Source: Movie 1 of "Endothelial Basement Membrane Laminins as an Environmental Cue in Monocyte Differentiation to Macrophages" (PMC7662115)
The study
The authors use intravital microscopy of the mouse cremaster muscle to follow monocytes at postcapillary venules, and ask whether laminins 411 and 511 in the basement membrane under the vessel endothelium affect how these cells behave.

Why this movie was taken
It illustrates the basic cremaster muscle model in a wild-type (WT) mouse. The mouse was anaesthetised; the chemokine CCL2 (500 ng in saline), used to draw in monocytes, was injected into the scrotum 1.5 or 3.5 h before the muscle was exteriorised (which of the two applies here is not stated). Single panel, phase contrast, greyscale: no fluorescent marker is shown, so cell types are not distinguished by label. Vessel borders are not marked in the frames. The printed clock runs from 00:00 to 29:30 over 60 frames, read here as min:s, so about 30 s per frame; its zero relative to the CCL2 injection is not stated. Scale bar 50 µm.

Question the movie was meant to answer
How do cells in and around the vessel behave over time in CCL2-treated muscle?

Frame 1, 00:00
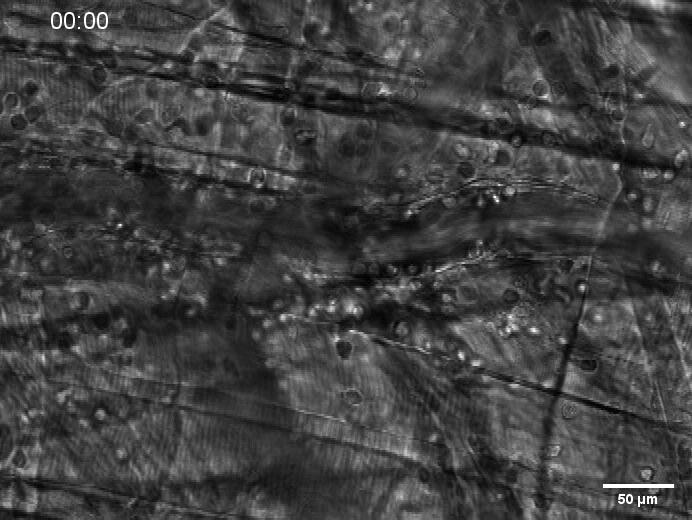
The cremaster is a thin sheet of striated muscle, its sarcomere banding visible in several fibres, fed by small vessels; the one crossing mid-field is probably the postcapillary venule. Two refractile walls enclose a lumen roughly 50 µm wide, and its streaky, unresolved contents fit blood moving too fast to be resolved into single cells.

Venules of this kind are where leukocytes usually leave the blood. From other work, selectins let them roll, chemokine signals activate integrins so they arrest and crawl, and they then cross the endothelium and its laminin-containing basement membrane. CCL2 acts through CCR2, mainly on inflammatory monocytes. The study asks how laminins 411 and 511 influence these steps; this wild-type movie provides the reference behaviour.

Recruitment seems already under way, as expected if CCL2 was injected hours earlier. Round cells line the inner face of both walls, notably in a row along the lower one, and probably are leukocytes slowed or held against the endothelium. Many more round cells, around 10 µm across, lie among the muscle fibres, with granular, refractile clusters just outside the lower wall. Some are probably emigrated leukocytes, but without a label they could include neutrophils, resident cells or escaped red cells. One frame cannot separate rolling, arrest and crawling, nor show where the outside cells came from.

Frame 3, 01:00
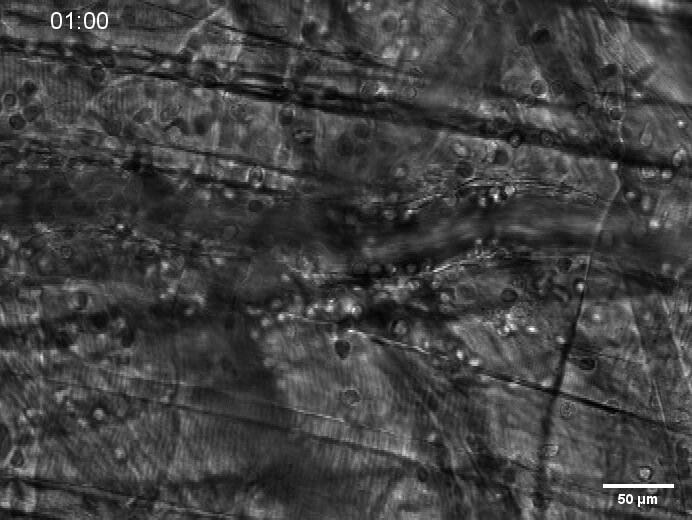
Leukocytes are being held in the venule against the blood stream, and a few are already creeping along its wall. The row along the lower wall and the small group beneath the upper one keep essentially the same arrangement through the minute, while the lumen stays streaked by flow. Farther left beneath the upper wall, two bright round cells each advance about 5 µm rightward along the vessel, beyond the tissue shift. Rolling leukocytes in cremaster venules can travel at tens of micrometres per second (PMC3603207), so rolling cells would have been replaced between frames; a few micrometres per minute fits crawling. If these cells are inside the vessel, activated integrins such as LFA-1, binding endothelial ICAM-1, probably both anchor them against shear and carry them forward; some could instead lie just outside the endothelium.

The cells among the muscle fibres and the refractile clusters below the venule stay put, apart from a shift of about a micrometre shared by the whole tissue. No cell can be seen crossing the wall.

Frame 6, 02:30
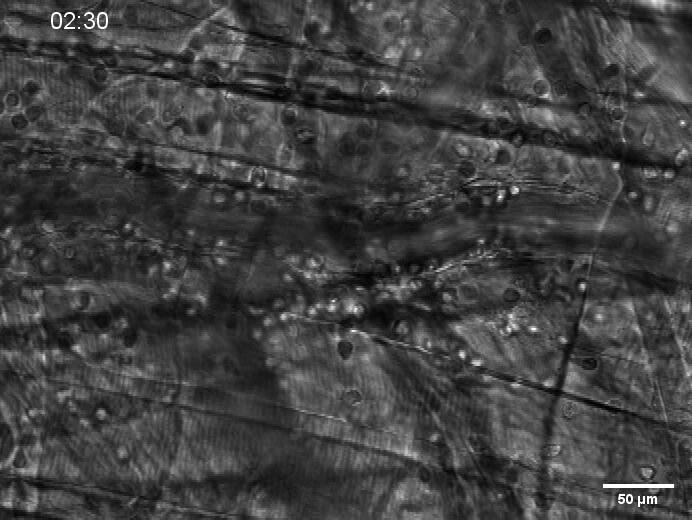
Several leukocytes crawl along the venule while most of those near the packed clusters stay nearly in place. Beneath the upper wall, one small bright cell left of the refractile group advances about 10 µm along the wall toward that group in 90 s, the two bright cells farther left gain about as much ground as in the first minute, and near the lumen's right end a dark, ringed cell covers roughly 15 µm. These rates, about 4 to 10 µm per minute, are far below rolling and fit integrin-dependent crawling, in which a cell makes new adhesions ahead and releases old ones behind. All of them go the same way along the vessel, while the muscle between them does not, apart from a shared shift of about 2 µm.

A faint round cell left of the packed clusters also edges the same way by a few micrometres, though its outline is hard to follow. The row along the lower wall and the clusters outside it keep their order. Phase contrast does not show which side of the endothelium each cell occupies, and no wall crossing is visible.

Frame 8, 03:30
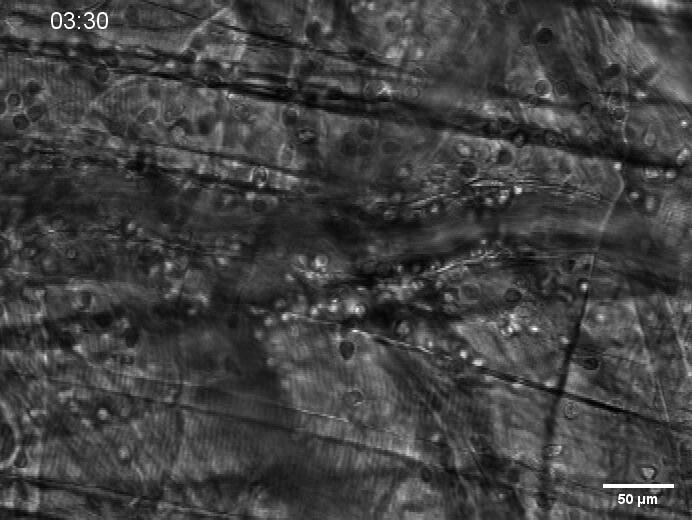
Crawling continues on both sides of the venule beside cells that are firmly retained. The small bright cell beneath the upper wall gains another 5 µm toward the refractile group in this minute, and the dark ringed cell near the lumen's right end about 10 µm. Left of the packed clusters, the round cell that seemed to be edging along now stands out sharply and has gained about 3 µm. It may also be coming into focus, but its movement agrees in direction with the other crawlers, so crawling is the better explanation.

The row along the lower wall and the packed clusters keep their order beside streaked, flowing blood, moving only with the shared 1 to 2 µm tissue shift. Adhesion there has outlasted three minutes, supporting stable integrin-mediated arrest for any of these cells inside the lumen. The refractile cells under the upper wall shift by a micrometre or so, still attached.

The cells among the muscle fibres hold their places, and no cell can be followed across the wall.

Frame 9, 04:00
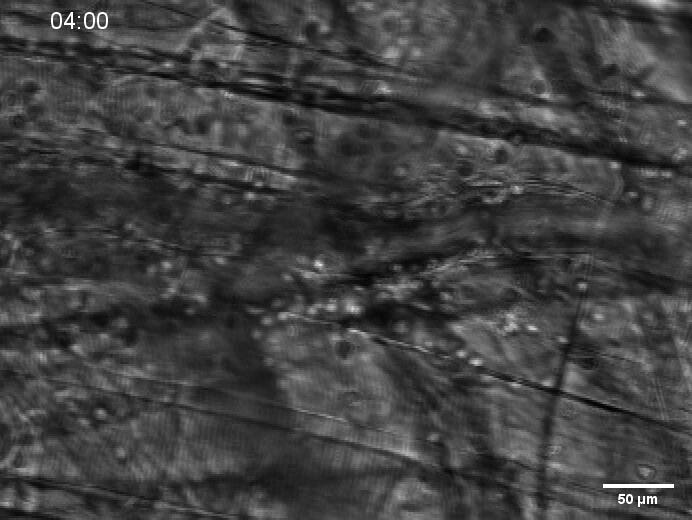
The leukocyte population shows no clear change over these 30 s, and firm retention along the lower venule wall now spans about four minutes. The row there keeps its general arrangement beside the streaked lumen. The packed clusters outside the wall, the refractile group among the muscle fibres and the paired cells further below also hold their positions.

The whole field has softened through a focus change, probably from a small movement of the muscle in depth, so the fading of many ring-shaped cells among the fibres is not evidence that they left or died. Cells at different depths respond differently, which probably explains why some bright cells persist while others fade.

The bright cell left of the packed clusters remains visible without a clear advance. At the few micrometres per minute seen so far, it would move only about a micrometre in 30 s, so this blurred frame says little either way about its crawling. The small crawler beneath the upper wall advances by about 2 µm. No cell can be followed across the endothelium.

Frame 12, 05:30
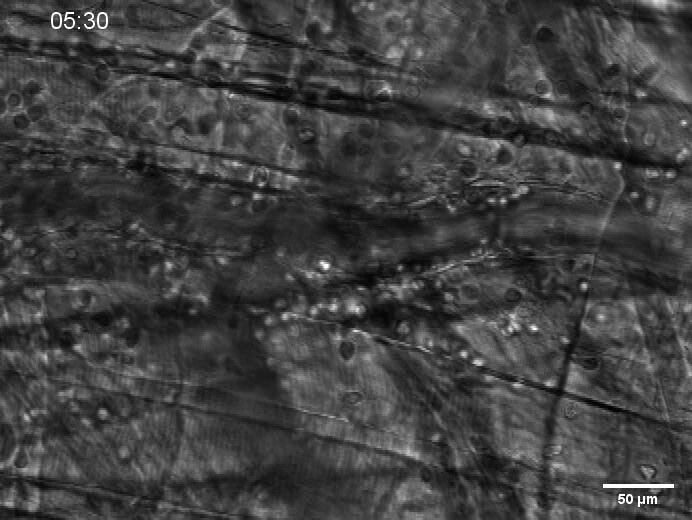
Leukocytes keep crawling along the venule while the lower-wall row stays in place. Beneath the upper wall, the small crawler gains about 9 µm toward the refractile group in 90 s. Left of the packed clusters, the bright cell advances about 3 µm beyond the tissue shift, slower but in the same direction. From 04:30, two dark, round cells about 10 µm across can be made out over the lumen toward its right end, and the lower of them moves rightward by several micrometres. These paces fit integrin-dependent crawling rather than rolling.

The row of round cells along the lower wall and the packed clusters outside it keep their order beside a lumen still streaked by flow. Any of these cells on the luminal side have held against shear for about five and a half minutes.

As the muscle comes back into focus by 04:30, the ring-shaped cells among the fibres reappear at their earlier positions, confirming that their fading at 04:00 was optical and that they neither left nor died. They stay put, and no wall crossing can be followed.

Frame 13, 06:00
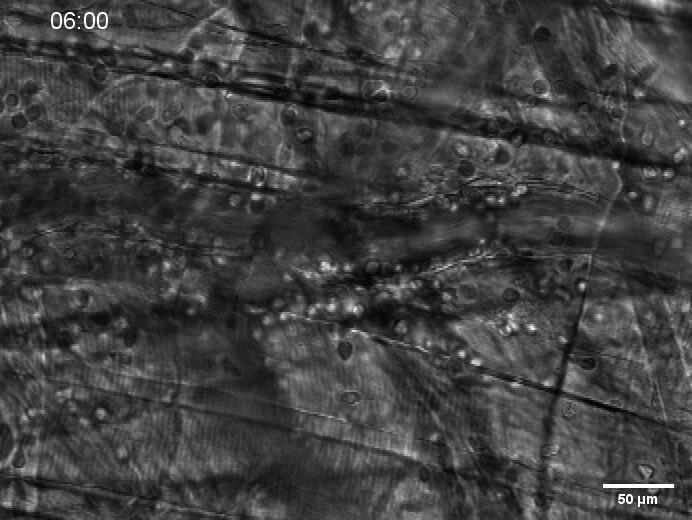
Most cells stay held along the lower venule wall while the crawlers continue. The row beside the streaked lumen, the packed clusters outside it and the refractile group among the fibres keep their arrangement through a shared tissue shift of 1 to 2 µm. For any of these cells inside the vessel, adhesion has now lasted six minutes. Beneath the upper wall, the small crawler gains about 3 µm more toward the refractile group.

The two dark, round cells over the lumen toward its right end are now crisp. They are not new arrivals: both could already be made out at 04:30, and the lower one has moved about 5 µm since then, roughly 4 µm per minute. They are therefore probably attached to the near or far side of the endothelium and crawling, since a free cell would be swept away within one frame interval.

A few ringed cells beside the lower wall near the clusters also stand out, but those among the fibres sharpen at the same time, so refocusing explains them better than recruitment. The same applies to the bright cell left of the clusters, which now resolves into several bodies. No cell can be followed across the wall.

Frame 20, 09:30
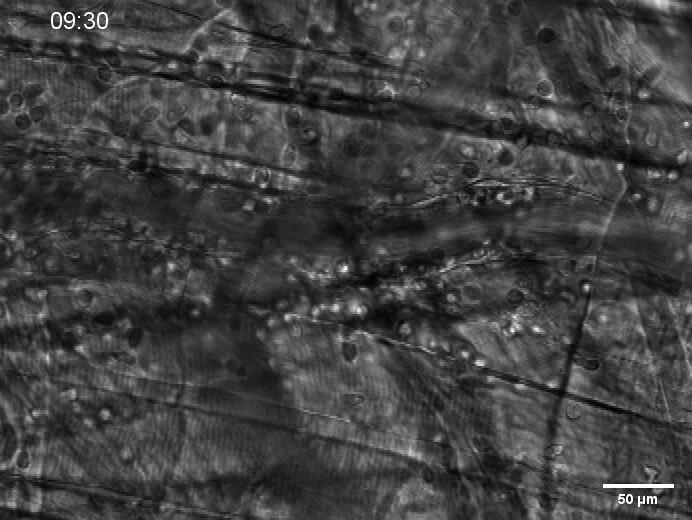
Slow crawling is now clear at several places in the venule, while most cells of the lower-wall row and the clusters outside it keep their order. Beneath the upper wall, the small crawler gains about 12 µm and reaches the rear of the refractile group by 09:30, so this group is being supplied by cells crawling in along the endothelium. Left of the packed clusters, the bright cell advances about 9 µm, close to 3 µm per minute. Its gradual, one-way progress supports integrin-dependent migration.

The two dark cells over the lumen's right end also crawl on. The lower one can be followed to 09:30, about 16 µm farther along, at nearly 5 µm per minute. The upper one moves about 10 µm by 08:00 and is then hard to see against the bright streak of flowing blood, which need not mean that it detached.

The cells of the refractile group itself shift much less, the leading one by about 4 µm, so crawlers seem to slow where they join it. The cells among the fibres do not move, and no wall crossing can be followed.

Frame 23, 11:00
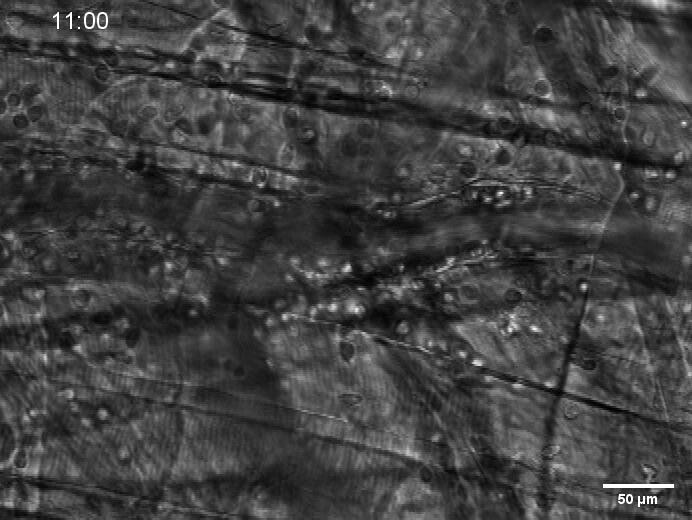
Crawling leukocytes pass along both walls and over the lumen, while the lower-wall row, the packed clusters and the cells among the fibres keep their arrangement apart from a shared shift of about 2 µm.

Near the lumen's right end, the dark pair continues rightward. The lower cell gains about 8 µm between 09:30 and 10:30, when the upper one becomes visible beside it again. Both are hard to see at 11:00, as they reach the thin bright strand that crosses the vessel, so overlap with that strand is a likelier reason for losing them than detachment.

A ringed cell emerges by 10:30 beneath the upper wall, left of the refractile group, and has moved on by 11:00. It is on a path that can be traced back along this wall for several minutes at roughly 7 µm per minute, so it is another crawler approaching the group, not a cell newly caught from the flow.

The crawler left of the clusters gains about 3 to 4 µm and dims, so it keeps its earlier pace. No wall crossing can be followed.

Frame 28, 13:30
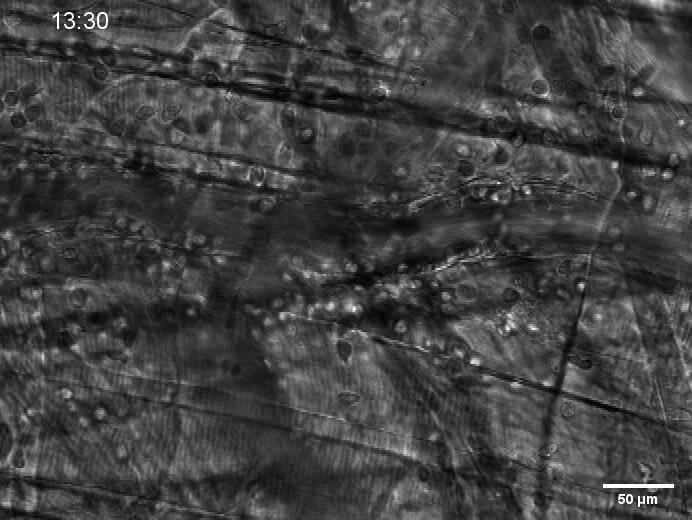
The upper wall carries a slow procession of leukocytes, while the lower-wall row and the clusters beside it mostly keep their places. The ringed cell left of the refractile group, bright at 11:30, advances about 20 µm along the wall by 13:30, roughly 8 µm per minute. It dims and becomes ringed again on the way, so its changing look is optical or a change of shape, and it has not detached. Within the group, the cells shift by only a few micrometres and are spaced more loosely, each creeping onward; the softer focus around 13:00 also makes some look fainter.

Over the lumen, the pair of round cells reappears beyond the bright strand by 13:00 to 13:30, still side by side, which supports steady crawling over their whole route. Their paired, parallel progress suggests that they respond to the same cue, possibly flow or a chemokine.

Left of the packed clusters, the crawler gains about 5 µm beyond the tissue shift. The cells among the fibres stay put, and no wall crossing can be followed.

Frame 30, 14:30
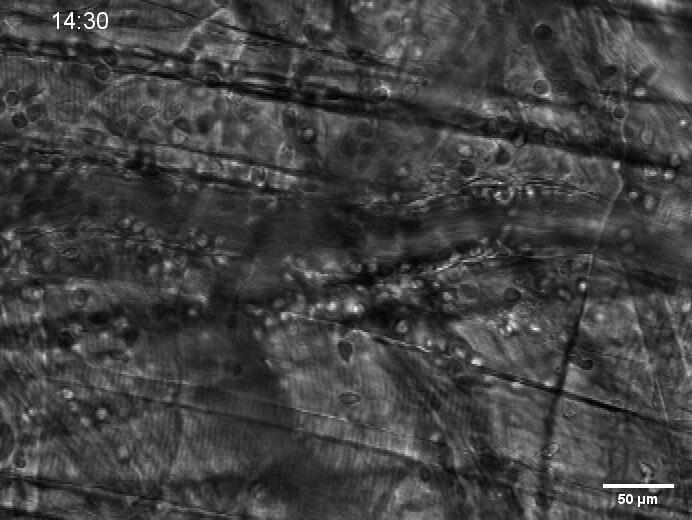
A leukocyte is probably firmly attached to the inner face of the upper venule wall, with other cells crawling toward it. In the refractile group there, one body resolves by 14:00 into a distinct ringed cell about 10 µm across that bulges toward the streaked lumen, and it keeps its place to 14:30 with its neighbours. Bright material was already there at 13:30, so this is probably a retained cell changing shape or coming into focus rather than a new arrival. The ringed crawler behind the group gains about 6 µm.

Near the lumen's right end, the pair of faint round cells shifts rightward together by roughly 5 µm beyond the 1 µm tissue shift. This continues the crawl they have made since they were dark cells over the lumen; their depth is unknown.

The crawler that started left of the clusters gains 2 to 3 µm, its usual pace, and is dim as it nears the lower-wall row; the brighter body behind it is a different cell. The lower-wall row and the cells among the fibres hold, and no wall crossing can be followed.

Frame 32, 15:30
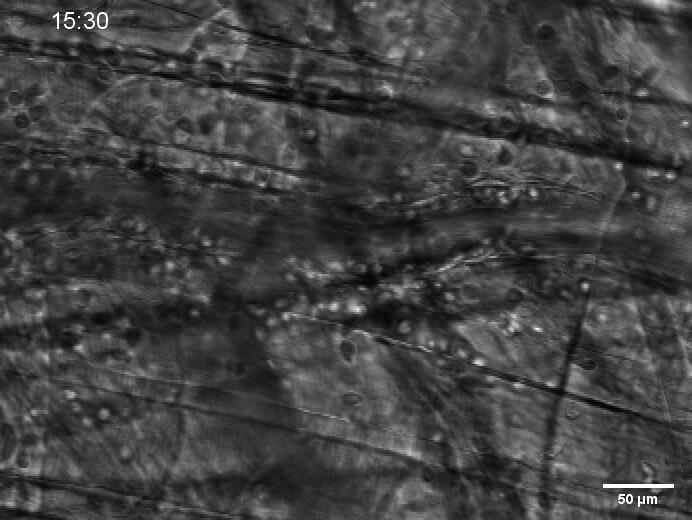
Leukocytes keep crawling through this minute, although softer focus makes them harder to see. Beneath the upper wall, the ringed cell behind the refractile group gains about 8 µm toward it. Much farther left along the same wall, another bright cell advances about as much. Near the lumen's right end, the faint pair moves on together by another 8 µm, so its crawling is confirmed. The dim crawler approaching the lower-wall row gains 2 to 3 µm.

The lower-wall row and the packed clusters beside it keep their order next to a lumen still streaked by flow, and move about 2 µm with the surrounding muscle. Any of these cells on the luminal side have now resisted shear for over 15 minutes, consistent with sustained integrin adhesion.

Under the upper wall, the ringed cell I described at 14:30 loses its clear outline, and the group now reads as several compact bright bodies near the same place. The tissue also softens, so this is probably refocusing rather than rounding up or detachment. It leaves the apparent bulge into the lumen as weak evidence for a cell changing shape. Cells among the fibres stay put.

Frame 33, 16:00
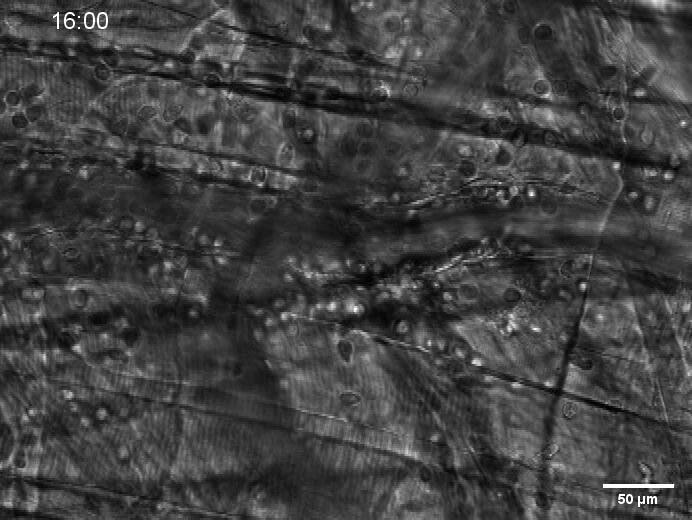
Retention and slow crawling both continue over these 30 s. The row along the lower venule wall, the packed clusters beside it and the refractile group among the fibres keep their arrangement, moving about 2 µm with the muscle while blood still streaks the lumen. The crawlers move only as far as their pace allows: about 3 µm for the ringed cell nearing the upper-wall group, roughly 7 µm for the bright cell far to its left along the same wall, and several micrometres for the pair near the lumen's right end.

The sarcomere banding sharpens again, so the muscle has come back into focus. Ringed cells emerging among the fibres and near the lower wall were therefore probably there already, rather than newly recruited. A faint ringed cell over the lumen, just right of the upper-wall group, is less certain: it could be a held or crawling leukocyte, or one at another depth.

The upper-wall group stays as compact bodies even though focus has improved, so the ringed outline I described at 14:30 does not return. Refocusing alone may not explain its loss; the cell may have shifted or sit at a different depth. No wall crossing can be followed.

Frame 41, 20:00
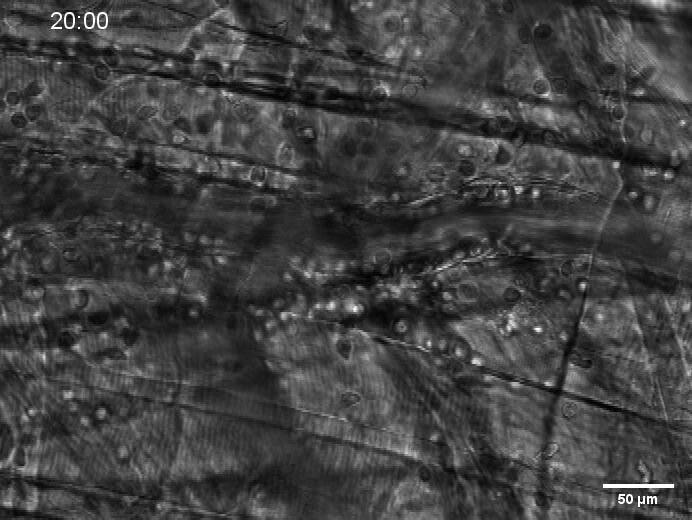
Over four minutes the leukocytes along the venule wall advance in one direction at very different speeds. Beneath the upper wall, the ringed crawler covers about 22 µm and reaches the rear of the refractile group by 20:00, with a second cell about 25 µm behind it gaining about 15 µm. Far to the left along the same wall, a bright cell travels about 40 µm, close to 10 µm per minute. The group itself respaces by only a few micrometres, so cells crawl in quickly and slow down there.

On the lower wall, the cell that was left of the clusters at the start has gained another 16 µm and now lies among the row above the clusters. A larger ringed cell about 10 µm across stands out just beside it at 20:00, toward the lumen; a similar ring was faintly visible nearby at 17:30. It could be a neighbouring crawler or a cell passing into focus. The bright body still left of the clusters is a later cell, moving about 1 µm per minute.

The row otherwise keeps its order beside streaked flow. Cells among the fibres hold their places, and no wall crossing can be followed.

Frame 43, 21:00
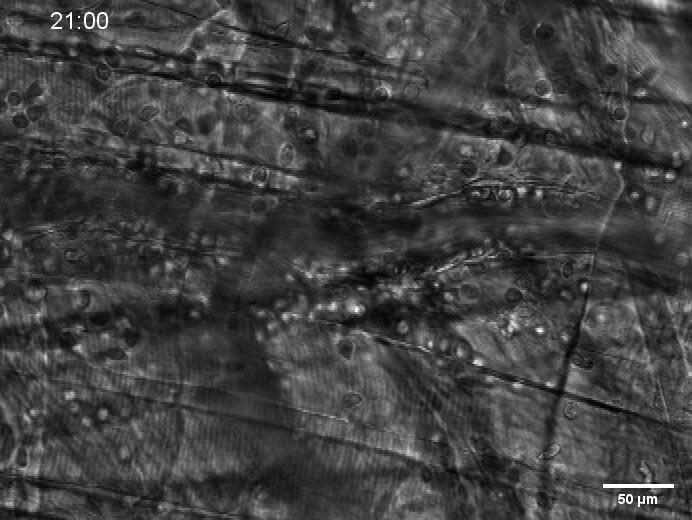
Leukocytes keep creeping along both walls while the lower-wall row stays in order. The ringed cell above the packed clusters, clear at 20:00, is fainter at 20:30. By 21:00 its outline lies roughly 4 µm or more farther right, beyond the shared tissue shift of about 1 µm, and the cell beside it in the row gains about 2 µm. Dark cells among the fibres also become clearer, so a focus change could explain the altered outline, but the direction and pace match the other crawlers, so integrin-dependent crawling is likely.

Under the upper wall, the ringed crawler has merged with the rear of the refractile group, which explains why its left members look more ringed. The cell following it gains about 5 µm, and the bright cell far to the left along the same wall about 13 µm. Faint round cells also appear over the lumen to the right of the group; refocusing or brief retention would both fit.

The clusters outside the wall do not move. No wall crossing can be followed.

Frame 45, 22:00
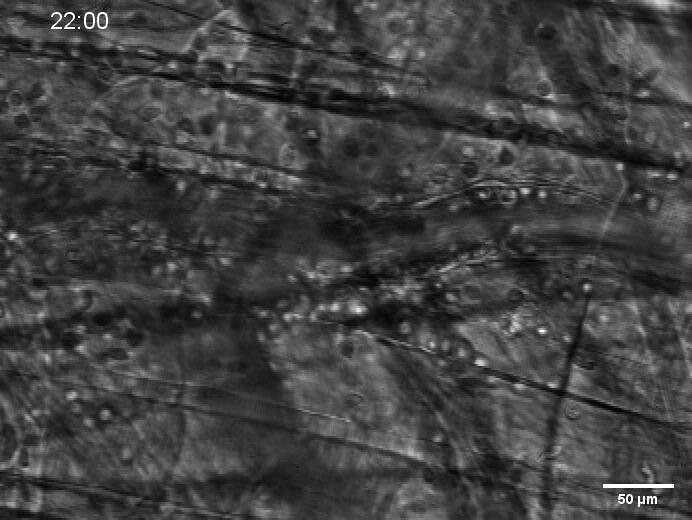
Crawling and retention both continue, although the muscle drifts out of focus by 22:00. Beneath the upper wall, the cell approaching the refractile group gains about 7 µm, and the bright cell far to its left about 12 µm. On the lower wall, the crawler now within the row above the clusters gains about 3 µm. The clusters outside that wall keep their order beside streaked flow, apart from a shared shift of 1 to 2 µm.

The ringed cell above the clusters stays visible to 21:30 and cannot be found at 22:00. Many ringed cells among the fibres fade at the same moment, so loss of focus is the simplest explanation, and those cells have probably not left. The ringed bodies under the upper wall look compact again in nearly the same places, which suggests that their ringed look was largely optical and that they stay attached.

At the right end of the lower-wall row, a small bright body now stands out toward the lumen. A fainter body can be seen in nearly the same place over the preceding minute, so it is probably a retained cell brightened by the focus change rather than one newly caught. No wall crossing can be followed.

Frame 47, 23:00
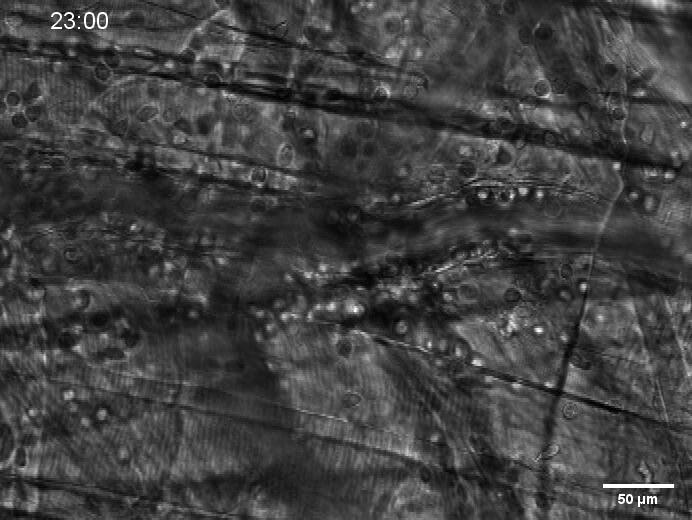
Crawling continues through 23 minutes, with most cells beside the clusters still retained. The muscle returns to focus, its sarcomere banding sharpening by 23:00, and ringed cells reappear among the fibres, confirming that their fading at 22:00 was optical. Beneath the upper wall, the cell approaching the refractile group gains about 8 µm and is now almost at its rear, and the cell far to the left gains about 6 µm. Two more round bodies, visible from 22:30 left of the group just under that wall, move much less. The cells of the group shift by only about a micrometre.

With clearer focus, the lower-wall row resolves into closely spaced round bodies, probably individual leukocytes still held beside streaked flow. The small bright body at the right end of that row is diffuse at 22:30 and compact again near the same place at 23:00, beside a darker round body. It has therefore probably been retained throughout.

Faint ringed cells also emerge over the lumen, one of them below the right end of the upper-wall group. They may be held leukocytes, though refocusing is as likely. The packed clusters move only with the tissue, and no wall crossing can be followed.

